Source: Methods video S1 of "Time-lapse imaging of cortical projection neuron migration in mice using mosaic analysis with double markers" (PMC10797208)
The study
The authors describe how to culture living brain slices from MADM mice, film sparsely labelled neurons, correct non-linear local drift with a software tool called Undrift, and track cells.

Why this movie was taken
It is an example recording before Undrift is applied. The tissue is a 300 µm coronal brain slice from an E16 mouse embryo, MADM-11 with Emx1-Cre, kept on a filter insert at 37°C and 5% CO2. Green is GFP, red is tdTomato, and yellow cells carry both. No gene mutation is stated. Single panel, confocal, 10x objective; the protocol's example setting is 7 z-planes 5 µm apart. The printed clock runs from 00:00 to 12:05 h over 51 frames, about 14.5 min apart. Scale bar 50 µm.

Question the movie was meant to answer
How do labelled neurons behave over time in the cultured slice, and how stable is the position of the tissue in the uncorrected recording?

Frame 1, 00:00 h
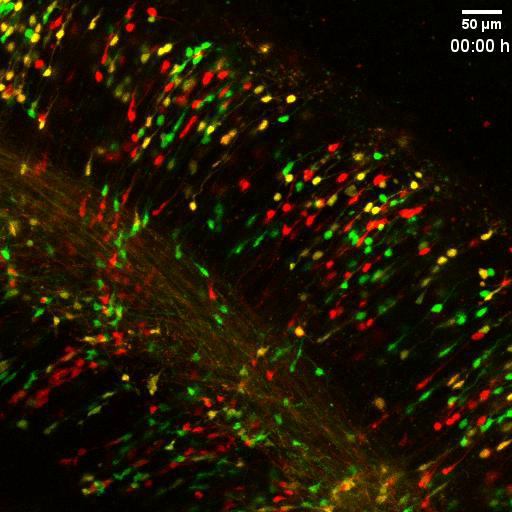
This slice spans the wall of the embryonic neocortex, from the germinal zones on the lower-left side to the pia facing the empty upper-right corner. Emx1-expressing radial glia divide near the ventricle. In other work, their neuronal offspring pass through a multipolar stage in the subventricular and intermediate zones, then become bipolar and climb along radial glial fibres into the cortical plate, later-born cells passing earlier ones. MADM makes this crowd readable: Cre-driven recombination between homologous chromosomes, depending on how they segregate, gives one GFP and one tdTomato daughter, or cells carrying both or neither. With no mutation stated, marker identity should not by itself predict behaviour.

At the start, all stages seem present. Radial strings of elongated cells fill the germinal side, probably progenitors and newborn neurons. A band of fine labelled fibres, probably axons, crosses the intermediate zone, with short, irregular cells scattered among it. Beyond it, spindle-shaped neurons extend leading processes toward the pia, the posture of radial migration, and rounder somata pack the cortical plate in clusters that may reflect related progenitors. One frame cannot show movement; the next 12 hours must separate somata advancing relative to their neighbours from tissue shifting as a whole.

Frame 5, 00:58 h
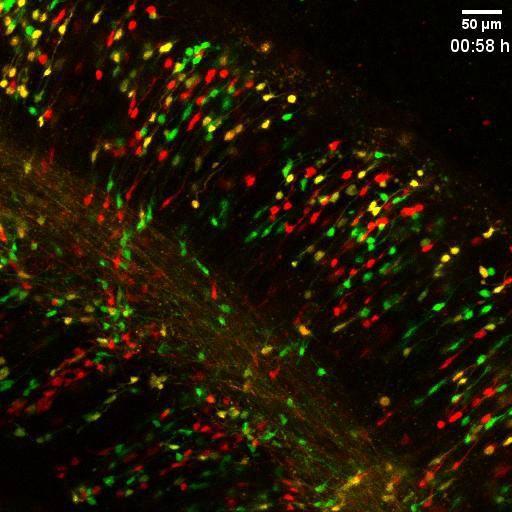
Single migrating neurons now separate from the tissue carrying them. In the intermediate zone below the cortical plate, a spindle-shaped tdTomato neuron advances toward the pia roughly 30 µm further than its neighbours, and nearby GFP neurons make smaller advances along parallel paths. That distance fits locomotion, in which, from other work, the nucleus follows its leading process in bursts along a radial glial fibre. Most somata packed beneath the pia hardly move, probably because they have settled.

Nearer the germinal zones, a double-labelled cell changes from elongated to many-branched without travelling clearly beyond its surroundings, as expected of a multipolar neuron probing before it polarises.

The slice also deforms. Cells and axons in the intermediate zone shift together by about 5–15 µm while the pial margin stays nearly still, and the deepest cells move the other way, toward the ventricle. Interkinetic nuclear migration could contribute to that, but shared movement in one direction favours local stretching, so one global shift could not correct it.

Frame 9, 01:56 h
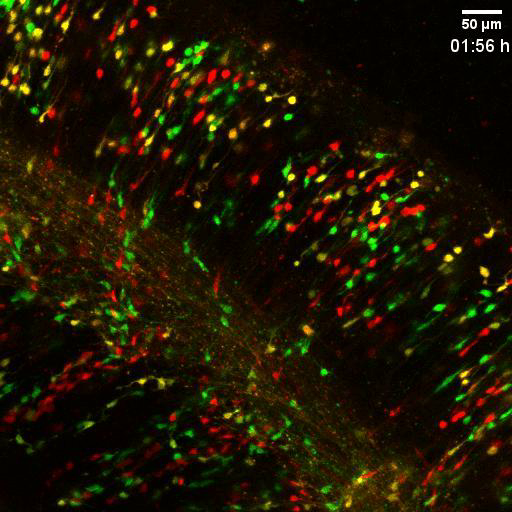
Locomoting neurons keep advancing through the lower cortical plate. A spindle-shaped tdTomato neuron moves about 20 µm pia-ward past a double-labelled neighbour whose soma barely shifts, and GFP and tdTomato neurons elsewhere make similar advances while neurons beneath the pia stay put. Similar advances in both colours fit the expectation that the marker itself does not set behaviour.

In the germinal region, the branched double-labelled cell drops its star shape for a few long sideways arms, and another double-labelled cell's process reaches toward it. It is probably still exploring; their overlap does not prove contact.

The intermediate-zone axons begin to break up into rows of puncta, gradually rather than all at once, with smooth strands still running between them. Axons severed by slicing can bead, but a slight focal shift could look similar. A rounded double-labelled cell below the plate dims and is gone between 01:41 and 01:56, through death or departure from the imaged depth.

Stretching persists: the pial margin holds while the deepest cells slip another 10–20 µm ventricle-ward.

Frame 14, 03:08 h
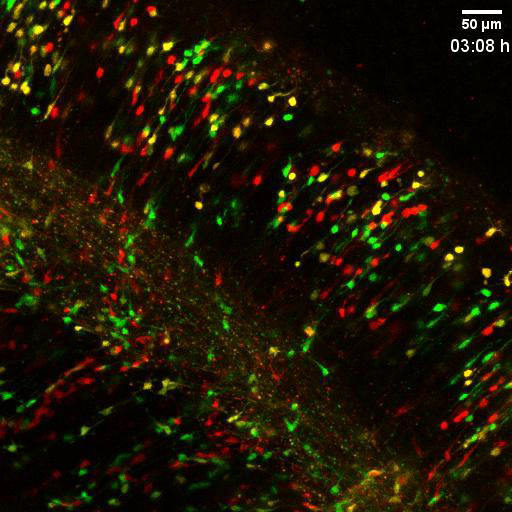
Locomotion and process remodelling continue side by side. The spindle-shaped tdTomato neuron below the cortical plate climbs roughly 30 µm further pia-ward, most of it in the first 45 minutes, and stretches out, while the double-labelled cell it passed stays put. A tdTomato neuron in the intermediate zone gains less than 10 µm and shortens, consistent with uneven, step-like progress.

At the base of the plate, a rounded GFP cell, which has carried a faint thread roughly parallel to the plate since the start, thickens it into a clear tapering process while its soma barely moves. In other work, multipolar neurons extend and retract processes in all directions and can send out an axon tangentially before polarising (PMC4231986); this may be an axon, but an exploratory process is equally possible. In the germinal region, the branched double-labelled cell pulls its long arms into shorter, thicker ones, and its neighbour becomes compact, so neither has committed to radial migration.

The intermediate-zone axons become more punctate still as the smooth strands thin out, making brief focal flicker less likely, though lasting depth drift could still mimic beading. Deep double-labelled cells slip about 10 µm ventricle-ward together against a steady pial margin: stretching continues.

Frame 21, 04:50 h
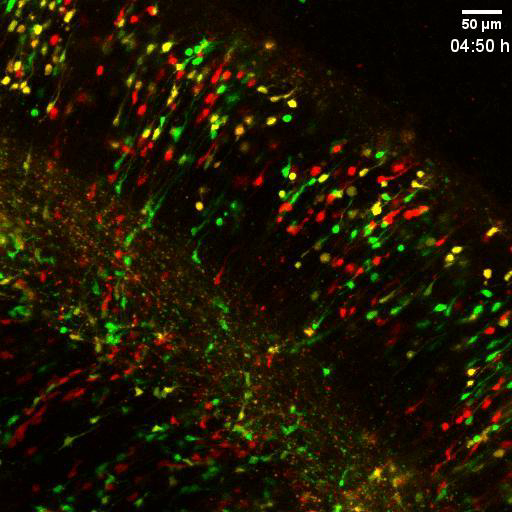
Several neurons below the cortical plate now extend leading processes before their somata follow. In the intermediate zone, the tdTomato neuron that had shortened keeps its soma almost in place but sends a process tip about 35–40 µm toward the pia, and a rounder tdTomato cell in the plate sharpens a similar tip. In other work on locomotion, the leading process advances first and the nucleus is then drawn in by cytoskeletal motors, so these may be neurons between nuclear jumps. GFP neurons entering the plate also lengthen along radial paths.

The rounded GFP cell at the plate base holds its sideways process for a while, briefly adds a short pia-ward one, then loses both and rounds up almost in place. This weakens the earlier suggestion of an axon and favours exploration, unless the processes left the imaged depth.

Deep double-labelled cells and neighbouring tdTomato strings slip about 20–25 µm ventricle-ward, the branched pair nearer the intermediate zone less, and neurons beneath the pia hardly at all. The intermediate zone, which had been carried sideways along its own layer, now also turns back ventricle-ward by several micrometres. That gradient supports continued stretching rather than independent migration.

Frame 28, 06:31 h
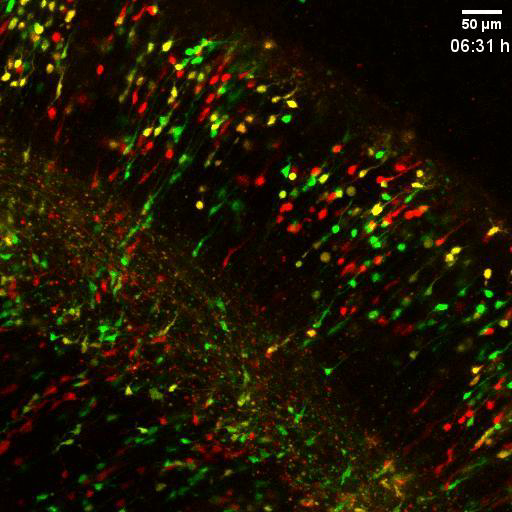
Several cells beneath the cortical plate now take on the bipolar, pia-directed form used for radial migration. In the intermediate zone, an irregular double-labelled cell becomes a spindle with one long process toward the pia, a likely multipolar-to-bipolar transition. Nearer the plate, another double-labelled cell also extends a pia-ward process while its soma barely moves. The rounded GFP cell puts out a sideways and a pia-ward process together, then keeps the pia-ward one, so its exploration gives way to radial polarity.

The intermediate-zone tdTomato neuron completes the predicted step: its soma advances 20–25 µm along the extended leading process, whose tip now reaches slightly farther ahead. Settled neurons beneath the pia stay put.

Deep in the germinal region, a double-labelled cell moves roughly 25 µm ventricle-ward toward a deeper double-labelled neighbour. The neighbour's soma instead jumps about 15 µm pia-ward between 05:04 and 05:19, then returns over the next hour and loses its long process, ending almost where it began. Such unequal movement between close neighbours weakens the stretching-only explanation given earlier; individual motility probably adds to tissue deformation.

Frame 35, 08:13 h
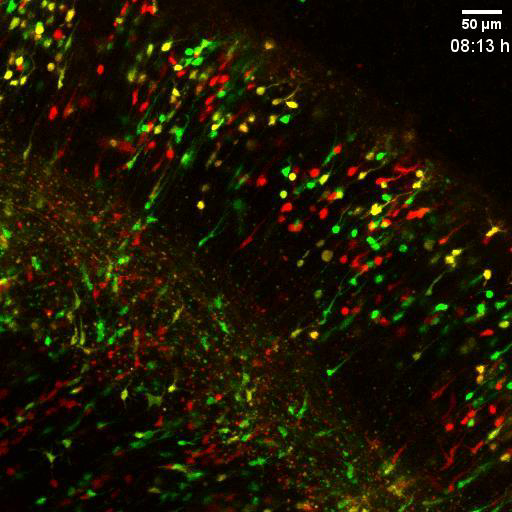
A group of neighbouring double-labelled cells at the border of the germinal and intermediate zones switches to bipolar form. Their irregular or sideways arms give way to long, nearly parallel pia-directed processes within about an hour, and they keep this posture while their somata barely move. This looks like the multipolar-to-bipolar transition. Its near synchrony may reflect shared birth time, lineage or local cues; shared marker does not prove kinship.

Farther along the route, cells that had already polarised now travel. The double-labelled spindle in the intermediate zone draws its soma roughly 35–40 µm along the path of its earlier leading process, and the tdTomato neuron ahead advances about 35 µm. The GFP cell below the plate lengthens its process but keeps its soma nearly still, probably awaiting nuclear movement.

In the germinal region, the paired double-labelled cells separate as the deeper one moves about 30 µm ventricle-ward and its neighbour about 20 µm; the deeper one sprouts several arms. Unequal displacement still fits cell motility added to stretching, with subpial neurons nearly fixed.

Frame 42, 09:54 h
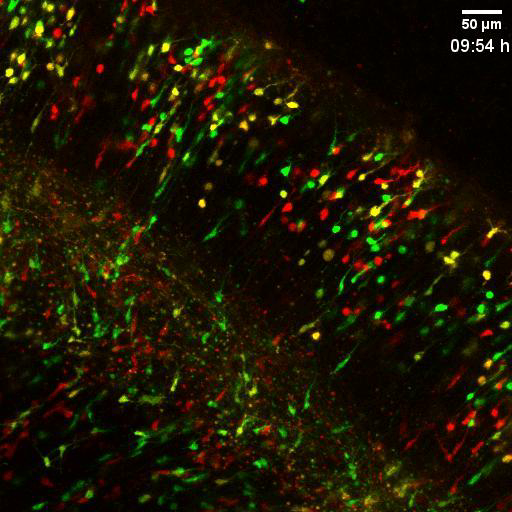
Locomotion and polarity now diverge between the two zones. Below the plate, the GFP cell left waiting behind its long leading process holds almost still for most of an hour, then becomes a spindle as its soma advances roughly 15–20 µm along that process between about 09:11 and 09:54. The pause followed by a step lasting about 45 minutes fits the predicted nuclear movement. The tdTomato neuron ahead climbs another 30–35 µm, and a GFP neuron entering the plate advances similarly, while most subpial somata stay put.

At the germinal–intermediate border, the double-labelled group does not hold its bipolar form. Two neighbours with parallel pia-directed processes grow sideways arms at their bases, and a third swaps its upright process for one lying sideways; another nearby stays radial and lengthens. The earlier multipolar-to-bipolar reading was therefore too firm: polarity here looks tentative and reversible, probably stabilising only in some cells. In other work, the transition requires a dominant pia-directed process to be stabilised (PMC4231986).

The deepest double-labelled pair drifts only about 10 µm further ventricle-ward, roughly half or less of its previous displacement, so the deep slip is slowing.

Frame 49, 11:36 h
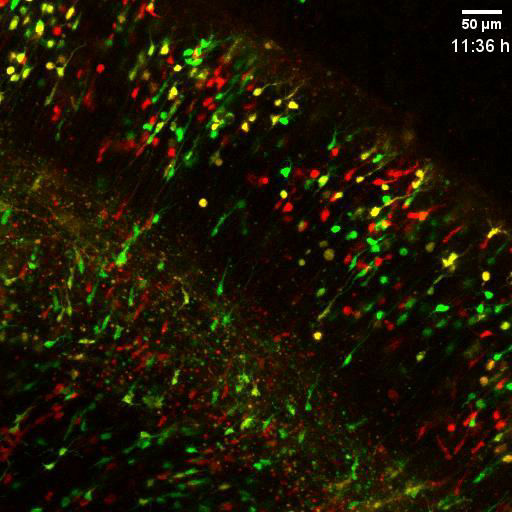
Polarity leads to travel in some cells while others keep exploring. At the germinal–intermediate border, a double-labelled cell with a long upright process advances its soma pia-ward in two short steps, roughly 12 µm just after 10:09 and about as much again near 11:00, while the neighbour lying sideways beneath it stays tangential. This supports selective stabilisation of radial polarity, although crowding makes exact identities uncertain.

Along the route, a double-labelled spindle below the plate climbs 25–30 µm past a rounded double-labelled cell that barely moves, and ends with a long pia-directed process. The GFP cell that made the nuclear step now advances its soma less than 10 µm but regrows a long, thin leading process, as expected if it is preparing another locomotion cycle.

In the germinal region, a double-labelled cell sends a process toward a branched neighbour, then withdraws it within about an hour, so any contact was brief. The deepest double-labelled pair shifts only about 5–6 µm, partly sideways along the germinal zone: ventricle-ward drift has nearly stopped, while subpial neurons remain nearly fixed.

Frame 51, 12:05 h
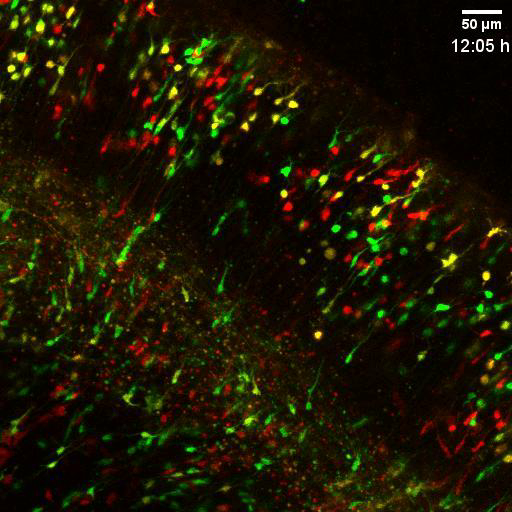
Polarity is still being rewritten at the germinal–intermediate border. A double-labelled cell lying sideways there, probably the one that stayed tangential until now, swings its process pia-ward by 11:50 and holds that direction at 12:05, though an adjacent GFP cell makes its outline hard to separate. Such a quick turn supports a flexible polarity that could lead to radial migration.

Farther along, a GFP neuron leaving the intermediate zone lengthens its leading process pia-ward while its soma stays put, as before a nuclear step. The double-labelled spindle below the plate advances only about 5–8 µm, and subpial somata hold still.

A long-rounded double-labelled cell in the lower plate vanishes between 11:36 and 11:50 while its neighbours remain. Death or detachment is more likely than a focal shift, but no fragments show which.

The deepest double-labelled pair no longer slips ventricle-ward; the deeper cell shifts a few micrometres back toward its neighbour. Drift has thus varied with depth and time, so a single global shift could not have corrected it.

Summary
In other work, cortical projection neurons born from radial glia pass through a multipolar stage, become bipolar and climb radial fibres into the cortical plate. This slice shows parts of that route in parallel. From the first hours, spindle-shaped GFP, tdTomato and double-labelled neurons advanced pia-ward in uneven steps. At 04:50 a tdTomato neuron had extended its leading process with its soma nearly still, and by 06:31 the soma had followed 20–25 µm. A GFP neuron that first carried a sideways process turned radial by 06:31, paused, stepped 15–20 µm between about 09:11 and 09:54, then regrew its leading process by 11:36.

Near the germinal–intermediate border, double-labelled cells stayed exploratory: several adopted pia-directed processes by 08:13, some had sideways arms again by 09:54, and one probably turned back pia-ward by 12:05. Most subpial somata stayed put, as expected of settled neurons. Meanwhile the slice deformed: deep cells slipped ventricle-ward against a nearly fixed pial margin, slowing after 08:13.

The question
The movie answers partly. Neuron behaviour is clear for isolated cells: locomotion at 00:58–03:08, process-then-soma steps at 04:50–06:31 and 09:11–11:36, and tentative polarity at 08:13–12:05. Both markers label locomoting cells, in line with equal migration speeds of control GFP and tdTomato neurons in comparable E16 slices (PMC10939316). Crowded deep cells cannot be followed with certainty.

Tissue position is clearly unstable. Most settled subpial neurons shift by several micrometres overall, up to about 15 µm, and a rounded, non-locomoting double-labelled cell at the plate base is displaced about 25 µm. One followed deep cell slips about 90 µm ventricle-ward, some 80 µm of it by 08:13, at roughly 10 µm per hour, and little afterwards. The intermediate zone is carried along its own layer until about 03:08, then partly back. Drift varies with depth and time, so one global shift cannot correct it. Methods video S2 is this same recording after correction: it removes about half of that deep cell's displacement, yet roughly 40 µm remains. The remainder could be ventricle-ward motility or incomplete correction, since the correction comes from the same images. Depth drift could still explain some disappearances.

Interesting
1. Deep cells gain and lose pia-directed processes (08:13–12:05). Other work holds that the multipolar-to-bipolar transition needs a stabilised, pia-directed process (PMC4231986), and these cells may be caught before that point. I am moderately confident, since crowding hides identities. Sparser labelling with centrosome and axon markers, and perturbed adhesion to radial glia, would test it.

2. Intermediate-zone axons change from smooth fibres to puncta, starting within the first hour and largely complete by about 02:30–03:00; they stay mostly punctate, with a few thin fibres visible late. Severed axons may be beading or degenerating, which could alter the substrate met by migrating neurons. Fibres in a second slice of the same protocol (Methods video S3) also become punctate over the first hours, which makes chance focal drift less likely. I am confident of the change, less of the cause. Deeper z-stacks, calcium imaging, or axon-protective treatment such as SARM1 loss would separate injury from focal drift.

3. Settled subpial neurons elaborate branched, often pia-directed processes, visible in some by 06:31 and fuller by 09:54–12:05, while their somata hardly move. This could be early apical dendrite growth after migration ends. I am fairly confident of the branching, but not of its identity. Staining the same cells for MAP2 and layer markers, and blocking reelin signalling, would test it.

